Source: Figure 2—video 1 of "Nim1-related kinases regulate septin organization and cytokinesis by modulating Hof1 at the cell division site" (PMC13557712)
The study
The authors delete, mutate or artificially re-target four septin-associated kinases (Elm1, Gin4, Hsl1, Kcc4) in Saccharomyces cerevisiae and use live imaging to examine septins, the contractile actomyosin ring and cell division.

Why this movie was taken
It compares Hof1, an F-BAR protein of the cytokinesis machinery at the mother-bud neck, across three strains. Panels, left to right: wild type, elm1 deletion (labelled Δelm1), gin4 deletion (labelled Δgin4). Green is Hof1 tagged with mNeonGreen (Hof1-mNG); magenta is mRuby2-Tub1, labelled tubulin that shows the spindle and is used to follow cell-cycle stage. Live cells, fluorescence only, no cell outline channel. The printed clock runs from 0 to 58 min, with images every 2 min; the paper's time-lapse images are shown as maximum-intensity projections of z-slices. The clock's zero is not stated to be a common cell-cycle event in the three panels. Scale bar 5 µm.

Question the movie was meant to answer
Where is Hof1 over time during the cell cycle, relative to the spindle, and does its localization, shape or persistence differ between the three strains?

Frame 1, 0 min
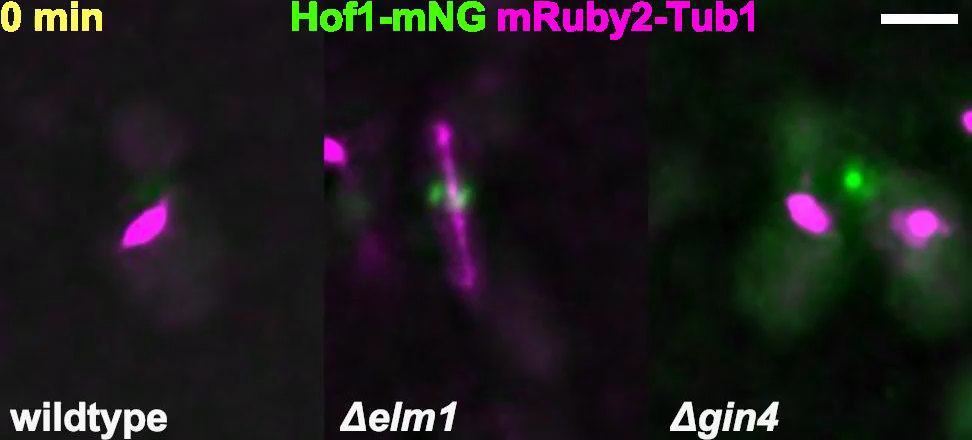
Budding yeast divides at the mother-bud neck, where a septin collar scaffolds the cytokinesis machinery. From other work, the F-BAR protein Hof1 joins the septins before anaphase, then shifts to the actomyosin ring around mitotic exit, helping couple ring constriction to membrane ingrowth and primary septum synthesis. Elm1 and Gin4 are septin-associated kinases, with Elm1 acting partly through Gin4, so deleting either tests whether Hof1 needs a properly organised septin scaffold to be recruited, shaped and released on time. Tubulin supplies the cell-cycle clock: a short, thick spindle before anaphase, a long, thin one in anaphase.

The strains start at different stages. The wild-type cell is pre-anaphase, with a compact spindle lying near the neck and only faint Hof1 beside its bud-facing end. The Δelm1 cell is already in anaphase: its thin spindle, roughly 10 µm long, threads between Hof1 patches on either side, as expected for a ring at the neck seen edge-on. Both Δgin4 cells have short spindles and diffuse cytoplasmic Hof1, while a compact Hof1 spot sits between them, off the spindle axes. It could be a remnant of an earlier division or misplaced Hof1; without outlines I can't tell. Because stages differ, these differences can't yet be attributed to genotype.

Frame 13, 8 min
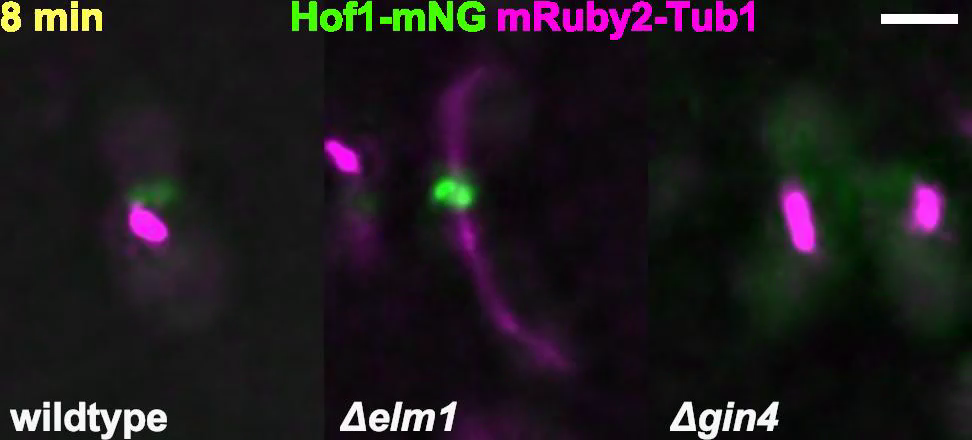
The wild-type cell recruits Hof1 to the neck before anaphase: a faint haze sharpens into a short band while the spindle stays compact. The spindle swings and ends up against that band, probably pulled by astral microtubules.

The Δelm1 cell pushes further through anaphase. Its tubulin now bends along both elongated cell compartments, roughly doubling in length, though the faint ends may include astral microtubules. The spindle still runs through the neck, so I see no sign yet of the disassembly that marks mitotic exit. Hof1 brightens there but remains two patches, so constriction isn't evident.

In Δgin4, the Hof1 spot between the cells fades and is gone by 8 min, favouring a remnant of an earlier division. The left cell's spindle lengthens slightly along the cell's long axis, and the right one turns and moves toward the former spot. Neither cell shows a distinct Hof1 band, although wild type has one with a similarly short spindle. This hints at weaker or later recruitment.

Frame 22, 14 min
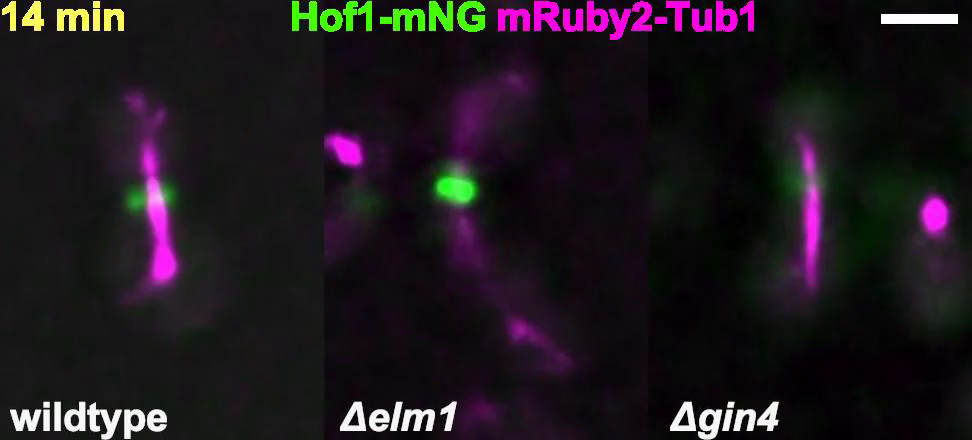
Wild type and the left Δgin4 cell now go through anaphase together, allowing a first stage-matched comparison. The wild-type spindle lengthens from about 10 min and by 14 min passes through the neck, flanked by Hof1 on both sides, as expected if it threads a Hof1 ring seen edge-on. The Δgin4 spindle reaches a similar length, roughly 10 µm, yet only a faint Hof1 band appears across it at 14 min. Hof1 can therefore reach the neck without Gin4, but later and more weakly here, provided the panels share similar contrast. The right Δgin4 cell stays pre-anaphase.

The Δelm1 cell remains in late anaphase. Its tubulin thins beside the neck from 10 min, probably because few microtubules overlap in the middle of a long spindle, but still spans it at 14 min, so mitotic exit isn't shown. Meanwhile its two Hof1 patches brighten until they read as one bar about 2.6 µm wide. This is continued loading at the neck during anaphase; because the bar saturates the display, a shift of Hof1 from septins to the actomyosin ring can't be read from it. The bar doesn't narrow, so there is no sign of constriction.

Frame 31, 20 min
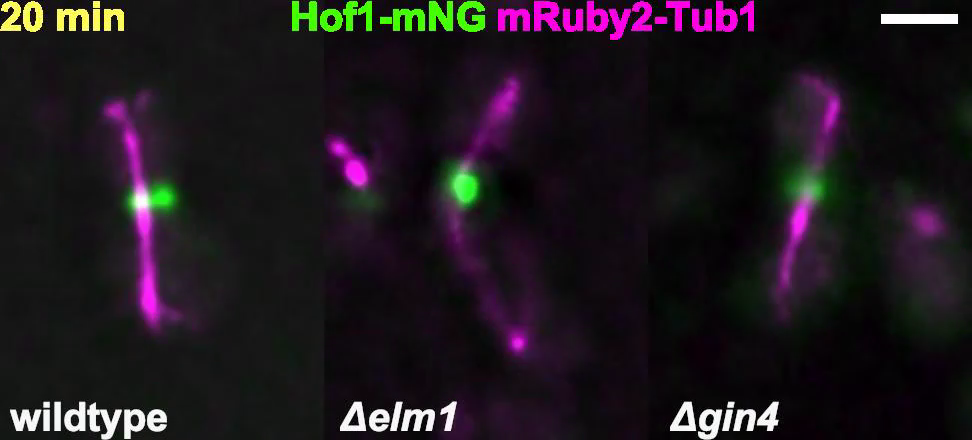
The Δelm1 cell is still in late anaphase. A thin tubulin strand continues from pole to pole past the neck, with the poles now about 16 µm apart and extra astral strands in one compartment, so its spindle has probably not broken. Hof1 holds its bar shape until 16 min, then changes form: it narrows across the neck from about 2.6 to 1.8 µm by 20 min while lengthening along the mother-bud axis from about 2.0 to 2.4 µm. A ring that simply closes should shrink in one direction without growing in the other, so the neck may be turning or Hof1 rearranging; early constriction isn't excluded.

Wild type and the left Δgin4 cell are also in late anaphase, their continuous spindles extending to roughly 13–14 µm. Wild-type Hof1 brightens but keeps its width, so the ring is loading without closing. Δgin4 Hof1 also accumulates, yet stays fainter and more diffuse at similar spindle length, strengthening the case for weak recruitment. The right Δgin4 spindle dims, possibly by leaving the imaged depth.

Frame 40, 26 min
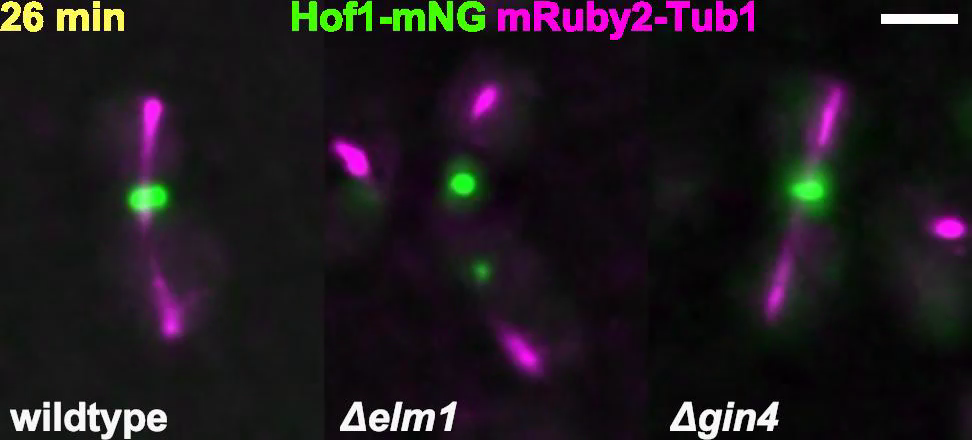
All three cells now reach or approach mitotic exit. In wild type the spindle is cut beside the neck by 26 min, with tubulin on the larger-compartment side down to the cytoplasmic level. In Δelm1 the strand that still crossed the neck at 24 min is gone at 26, leaving short stubs near the poles. The left Δgin4 spindle thins at the neck by 24 min, but a faint thread still crosses at 26. Δgin4 Hof1 sharpens meanwhile from a diffuse band into a bright, compact bar, nearly matching wild type. The earlier weak-recruitment reading therefore narrows to the period before exit, probably septin-dependent loading, while recruitment to the actomyosin ring may be largely spared. In other work, Hof1 mutants that bind septins poorly load weakly in mitosis but reach the ring normally [PMC11035697].

Wild-type Hof1 intensifies into a more continuous bar about 2.6 µm wide, barely narrower than in anaphase. Δelm1 Hof1 shrinks from its elongated form to a dot about 1.7 µm across as the spindle breaks, consistent with constriction beginning. A second, weaker Hof1 spot appears at 24 min and brightens by 26 min inside one compartment, about 6 µm from the neck. It could mark misplaced septins or a new bud site.

The right Δgin4 spindle returns bright and short, still pre-anaphase.

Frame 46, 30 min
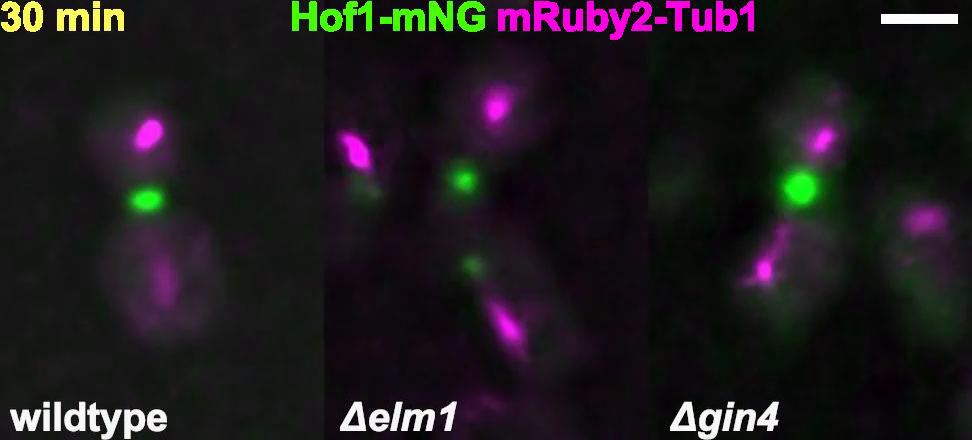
Wild type and the left Δgin4 cell complete spindle disassembly. By 28 min no tubulin crosses either neck, and the spindle halves collapse into short arrays, probably at the spindle poles, with some tubulin now diffuse in the cytoplasm. Wild-type Hof1 narrows promptly from about 2.6 to 1.9 µm by 28 min, consistent with ring constriction licensed by mitotic exit. At 30 min it looks flatter and no narrower, so closure isn't shown; in other work Hof1 constricts only partly with the ring [PMC11035697].

Δelm1 follows the same order. Within 2–4 min of spindle breakdown its neck Hof1 closes from about 1.7 to 1.4 µm and begins to dim, so Hof1 compacts further here than in wild type. The second spot peaks at 28 min, about as bright as the neck dot, then fades sharply, so a stable new bud-site assembly isn't supported.

Δgin4 Hof1 behaves differently. Its bar becomes a round mass a little over 2 µm across, extending further along the mother-bud axis as it changes shape and never narrowing across the neck. Hof1 may be less tightly confined to a ring plane, perhaps because the septin scaffold is disorganised.

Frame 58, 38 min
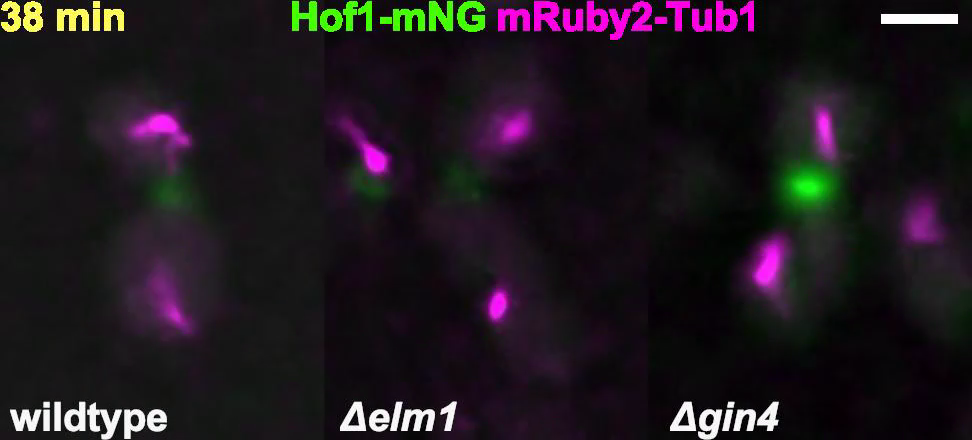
The wild-type cell now clears Hof1 from its division site. Its compact bar lasts through 34 min, dims by 36 and is only a haze at 38, about 12 min after spindle breakdown. Disassembly probably combines release from the neck with proteolysis; in other work, SCF-Grr1 targets Hof1 for degradation [PMC11035697]. The bar fades at about 2 µm without narrowing further, so Hof1 isn't seen closing to a dot here.

Δelm1 clears on a similar schedule. Its neck dot loosens into an irregular, dimmer patch at 32–34 min and almost vanishes by 38, also about 12 min after its spindle broke. Its second spot fades out, so it was transient. A neighbouring Δelm1 cell, still with a compact spindle, carries a broad, faint Hof1 patch beside it, so some Hof1 loads before anaphase without Elm1.

The left Δgin4 cell holds Hof1 longer: about 10 min after tubulin left the neck it still carries a strong signal. Its round mass flattens and dims at 34 min, then rebrightens as a broad band with a diffuse halo; focus may contribute, but clearance is clearly incomplete. The right Δgin4 spindle remains short, suggesting a prolonged pre-anaphase state.

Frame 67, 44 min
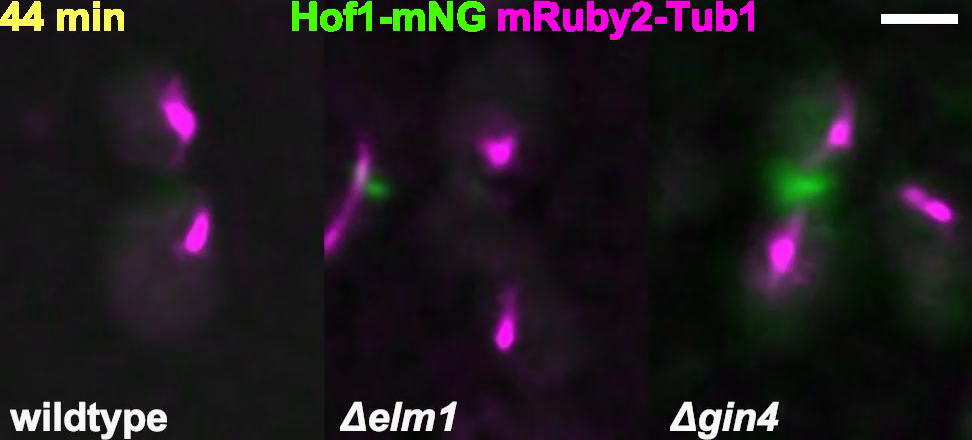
Wild type finishes clearing Hof1: the haze fades to near background by 42–44 min, 16–18 min after spindle breakdown. Tubulin in its larger compartment brightens and moves beside the old division site between 42 and 44 min. This is probably the spindle pole reorienting for the next cycle, perhaps toward an adjacent bud site, but no bud or new Hof1 assembly is visible.

Neck Hof1 in the Δelm1 cell followed earlier also reaches background by 40–42 min, about as soon after breakdown as in wild type. The neighbouring Δelm1 cell enters anaphase: its short spindle reaches its faint Hof1 patch at 40 min, then elongates rapidly through it from 42. Hof1 sharpens and nearly doubles in brightness beside and over the spindle, so loss of Elm1 doesn't prevent loading in anaphase.

The left Δgin4 cell still retains Hof1 about 16 min after breakdown, when wild type had nearly none. Its dimmer band widens from about 2.5 to 2.9 µm instead of narrowing, supporting delayed clearance without visible closure. The right cell's spindle is about 3 µm at 44 min, no longer than at the start, so it remains pre-anaphase.

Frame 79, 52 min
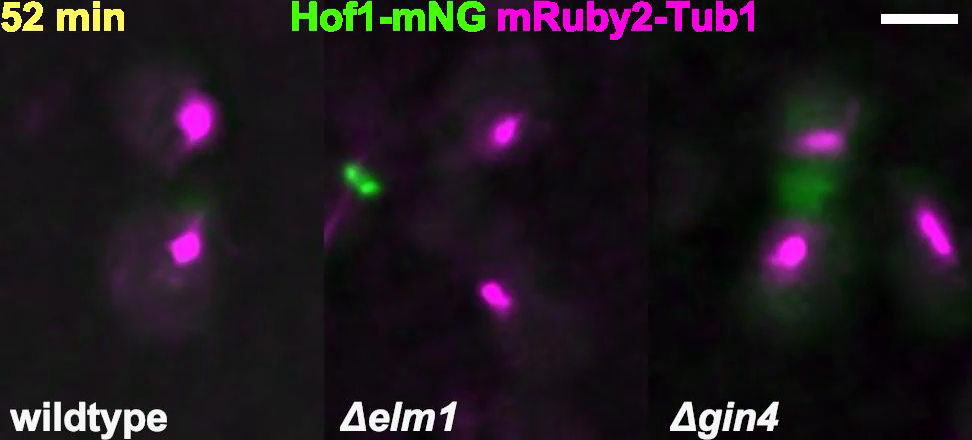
The neighbouring Δelm1 cell now appears to enter mitotic exit. Its spindle still crosses the neck through 48 min, but the segment beyond the ring fades at 50 min and is gone by 52, leaving a thin strand on one side. Hof1 brightens in the same window and resolves into two adjoining spots about 2.5 µm across, as expected for an unconstricted ring seen edge-on. Hof1 can therefore accumulate up to mitotic exit without Elm1, building on its weaker pre-anaphase and anaphase loading.

The left Δgin4 cell still retains Hof1 some 24 min after spindle breakdown. The band dims and spreads along the mother-bud axis into a block roughly 3 µm wide and 2.5 µm long. Hof1 is probably dispersing over the neck cortex or a disorganised septin zone rather than closing with a ring.

The right Δgin4 spindle varies between about 2 and 3.5 µm without sustained growth, so it remains pre-anaphase; tilt probably explains the length changes.

Wild type has lost its neck Hof1, and its compact poles project microtubules toward the old division site. A very weak Hof1 patch, just above the cytoplasm, shows where they point at 50–52 min; it could be residual Hof1 or an early sign of a new site.

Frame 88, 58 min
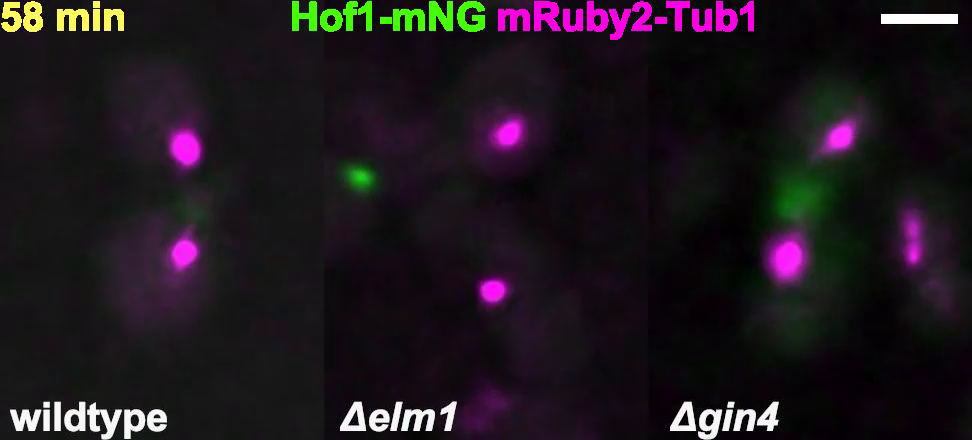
The neighbouring Δelm1 cell now appears to constrict its ring. Its last spindle strand fades by 54 min as the two Hof1 spots fuse into a bar about 2.1 µm wide, which shrinks to 1.4 µm by 56 min and remains a compact dot at 58. The first Δelm1 cell and wild type also narrowed Hof1 within a few minutes of spindle breakdown, so Hof1 can concentrate and apparently close on time without Elm1. The dimming at 56 min partly recovers, so it isn't clearance.

The left Δgin4 cell still holds a broad, uneven Hof1 patch about 30 min after spindle breakdown, whereas wild type and the first Δelm1 cell cleared within about 18. Gin4 loss therefore mainly broadens and prolongs Hof1 here, probably through poor septin organisation or delayed removal.

The right Δgin4 spindle becomes two-lobed, probably kinetochore microtubules clustered near each pole, and never elongates decisively. In other work, septin defects delay mitosis through Swe1 [PMC3343086]; that could apply here.

Wild-type poles draw closer to the old division site. The weak Hof1 patch beside it persists from 50 min, so it is more than a flicker, but it stays too faint to say whether it is residual or new recruitment.

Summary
Septins recruit Hof1 to the mother-bud neck. After mitotic exit, Hof1 is thought to act with the actomyosin ring and is then removed. Tubulin stages each cell.

In wild type, Hof1 forms a neck band before anaphase (8 min), flanks the elongating spindle (14 min) and becomes a compact bar as the spindle breaks (26 min). It narrows from about 2.6 to 1.9 µm by 28 min, is nearly gone by 38 and reaches near background by 42–44.

The first Δelm1 cell starts in anaphase. Its Hof1 patches brighten into a bar by 14 min, change shape at 16–20 while tubulin still spans the neck, and close to a dot of about 1.4 µm by 28–30, just after the spindle breaks (24–26 min). The dot loosens from 32 and is gone by 40–42. A neighbouring Δelm1 cell has faint Hof1 before anaphase and repeats the sequence up to the dot at 58 min.

In the left Δgin4 cell, Hof1 loads weakly during anaphase and brightens as the spindle thins and breaks (24–28 min). It rounds up by 30, then spreads into a broad patch that persists at 58 min. The right Δgin4 cell never clearly elongates its spindle.

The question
The movie answers this partly. In all three strains Hof1 reaches a neck crossed by the anaphase spindle and is strongly concentrated there at spindle breakdown. Δgin4 differs most: Hof1 is faint at 14 min, round at 30, broad at 44 and still present at 58, about 30 min after breakdown, whereas wild type cleared within 16–18. Δelm1 keeps a compact, apparently closing Hof1 structure and clears it about as quickly as wild type, within about 16 min of breakdown; it compacts further than wild type. Pre-anaphase Hof1 in Δelm1 is seen in only one cell, as a weak, broad patch. Only one wild-type, two Δelm1 and one Δgin4 cell show division. Starting stages differ, bright Hof1 saturates the display, and neither septins nor myosin is labelled, so ring closure and mechanism remain inferred.

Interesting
1. Δelm1 Hof1 forms a second spot about 6 µm from the neck at 24–32 min, brightest at 28. It could mark misplaced septins or an abortive bud site; in this study's septin movie, a Δelm1 cell carries septins at its bud tip. Confidence is low to moderate; septin and cell-outline markers would test it.

2. The right Δgin4 cell stays without clear anaphase for 58 min while its neighbour divides. Swe1-dependent delay could act unevenly between cells. I am confident the spindle stays short, but unsure why; deleting SWE1 and timing many cells would test it.

3. Δgin4 Hof1 spreads along the mother-bud axis after spindle breakdown. It may stay on disorganised septins or escape Grr1-dependent degradation. In this study's other movies, septins of a Δgin4 cell spread away from the neck after anaphase, while Inn1, another cytokinesis protein, still forms a compact dot of about 1.1 µm in Δgin4 and leaves about 10 min after arriving. This favours Hof1 lingering on septins over a ring that fails to close, but these are different cells. Imaging Hof1 with a septin and Myo1, and measuring Hof1 turnover in synchronised Δgin4 and grr1 cells, would separate these explanations.

